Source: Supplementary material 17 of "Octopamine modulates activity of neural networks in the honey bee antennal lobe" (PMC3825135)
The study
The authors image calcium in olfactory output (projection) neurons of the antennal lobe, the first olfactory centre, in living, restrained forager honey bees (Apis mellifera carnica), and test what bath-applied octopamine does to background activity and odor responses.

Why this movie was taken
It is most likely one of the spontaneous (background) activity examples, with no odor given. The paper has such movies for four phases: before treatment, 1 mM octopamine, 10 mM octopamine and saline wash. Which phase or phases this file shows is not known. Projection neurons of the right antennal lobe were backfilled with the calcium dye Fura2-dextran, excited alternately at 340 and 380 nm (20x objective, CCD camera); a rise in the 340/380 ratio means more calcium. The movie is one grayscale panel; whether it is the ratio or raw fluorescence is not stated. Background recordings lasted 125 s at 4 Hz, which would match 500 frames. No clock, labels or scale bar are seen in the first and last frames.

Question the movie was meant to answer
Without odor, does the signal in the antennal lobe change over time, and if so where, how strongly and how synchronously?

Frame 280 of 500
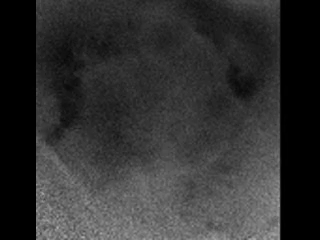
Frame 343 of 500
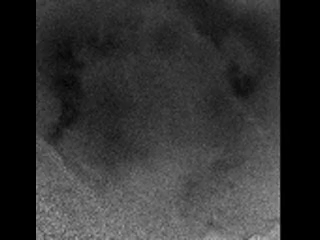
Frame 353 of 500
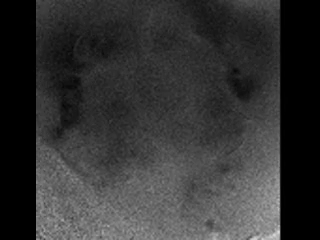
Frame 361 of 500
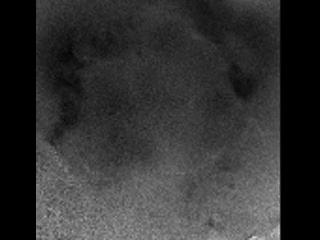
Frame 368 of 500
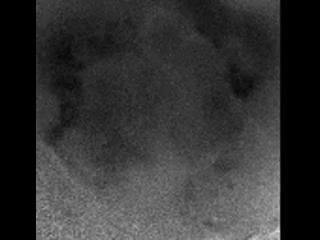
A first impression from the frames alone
Neighbouring glomeruli burst in turn, with an order that is not always the same. Frames: in the measured traces the core bursts at 232, its edge-ward neighbour at 243, the core and the one below at 250, the one above at 263 and the edge-ward one again at 270; later the order is below (371), core (374), above (376-377), and core (460) then above (470). At 415, 422 and 426 it reverses to above, core, above. The sheets agree in part: the core is dark and compact beside a paler neighbour at 143 and 470, and paler beside a darker neighbour at 171 and 228. Knowledge: local interneurons link glomeruli. Inference: activity may be handed between neighbours, through release from inhibition or weak excitation, with lags of 0.5-3 s at 4 Hz, which is slow for one synaptic step. Such turn-taking could keep active glomeruli distinct. Independent chance bursts remain the simplest alternative, because frequent events in few glomeruli will produce apparent sequences.

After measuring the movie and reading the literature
Neighbouring bee glomeruli show no detectable turn-taking
Four neighbouring odor-processing units in one resting honey bee brain show real, brief calcium bursts, but in this 125-second record bursts follow one another between neighbours no more often than chance.

The test the claim needs, more bursts in a neighbour 0.5-3 s after a burst than chance gives, came out negative. In four glomeruli with 98 events, 109 ordered pairs fell in that window against 114+-9 after circular shifts, and 11 three-glomerulus chains against 11.8+-3.3. Within the reader's own span it was 49 against 52.5+-5.6; across all 18 sources, near pairs gave 460 against 454+-17. Lagged correlations among the four are at chance (maximum p=0.31, mean p=0.27), and near pairs are no stronger than far ones. That was the reader's refuting result.

The bursts themselves are real. Independent component analysis gives compact, glomerulus-sized sources. All 14 quoted bursts checked reach at least 1.5 SD in the named glomerulus, 10 reach 2 SD, and 12 count as separate events; I assigned the glomeruli partly from these times. Bursts found in one half of a glomerulus appear in the other half in 4 of 4, though background half-discs share some signal too. But the quoted order is a selection: the glomerulus below also bursts at 232, 242, 248, 258 and 261, and the quoted windows are the busiest (32 against 18 events per 100 frames).

The null has limits. The event test is weak (17 of 40 detections at strong hand-off). The correlogram finds smeared ring coupling of 0.2 in about 90% of runs, but misses most single-pair coupling of 0.2. Going the other way, small discs gave p=0.04 for the strongest lag (core to below, 8 frames) and below-to-edge Granger p was 0.019, both uncorrected.

The coupling that is seen is simultaneous, in three of six quartet pairs with full masks, weaker with small discs and declining with distance. Scattered light or shared input could cause it; these were not separated. No mechanism was tested.

The file is the untreated phase: its traces match the 'pre' section of movie 18 in 18 of 18 sources. None of that movie's four phases shows excess hand-offs, but they probably come from the same bee, so nothing is claimed for other bees.

The source paper already reports fluctuating background with low correlation between glomeruli, without lags in the passages and figures I saw. The nearest opened paper, PMC10299490, finds Granger links carried by fast signals in odor trials, a different time scale. What remains new is only a negative test.

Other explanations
(1) Weak true hand-off, ~7%. For: core to below at 7-8 frames (r 0.13-0.16; 8-px halves 0.20/0.09), core to edge at 2 frames (0.13-0.14), edge to above at 12 frames (8-px halves 0.09/0.19); max-lag p=0.04 with 8-px discs, uncorrected. Against: p=0.31 with full masks and 0.21 without global subtraction; the top pair changes with disc size.
(2) Synchrony between touching glomeruli, from shared input or optical bleed: the coupling seen. Zero-lag z about 6 in 3 of 6 quartet pairs with masks (core-edge, core-below, above-edge), r 0.09-0.13 with small discs; mean r 0.11 below 30 px falling to -0.09 beyond 120 px, the negatives partly due to global subtraction. Bleed versus shared input was not separated. This is not turn-taking.
(3) Mutual suppression, ~3%: negative-lag statistic p=0.96 (0.24 with 8-px discs); only the non-adjacent above-below pair has z -2.1 at lag 0, which global subtraction can produce.
(4) Bursts are noise or motion, ~3%: motion R2<=0.07; held-out halves confirm bursts. Caveat: background half-discs also correlate (0.39-0.62, or 0.07-0.32 without global subtraction) versus 0.64-0.83 in glomeruli, so some shared non-glomerular signal remains.

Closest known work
PMC3825135 (source, opened): same data; low correlation and constant fluctuation reported; no lag or order test. PMC10299490 (opened): Granger links between honey bee glomeruli in calcium imaging, also after odor offset, about 12% density, carried mainly by fast components. Same: directed influence between glomeruli. Differs: odor-trial windows and fast signals, not 0.5-3 s neighbour bursts in a 4 Hz odor-free record. My exploratory Granger test (306 pairs): 6 of 64 near pairs (9.4%) and 15 of 242 far pairs (6.2%) at p<0.05, 0 after Bonferroni (min 0.0015). Galan et al. 2006, which the source cites for low correlation, was not found and not opened. Left as new: only a negative lag test and the phase identification.

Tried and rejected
Hand-off counts at four thresholds, over the whole movie, frames 232-470 and all 18 sources; switch fraction; chains; direction asymmetry (largest core-edge lag +1, z 2.0, uncorrected); correlograms with masks, discs of 6-12 px, with and without global subtraction; Granger; near versus far. Limits: movie 18 signal was recovered as red minus blue, goes flat in part of 1 mM, 89-139 frames per phase. Not possible here: a second bee, receptor or GABA block.

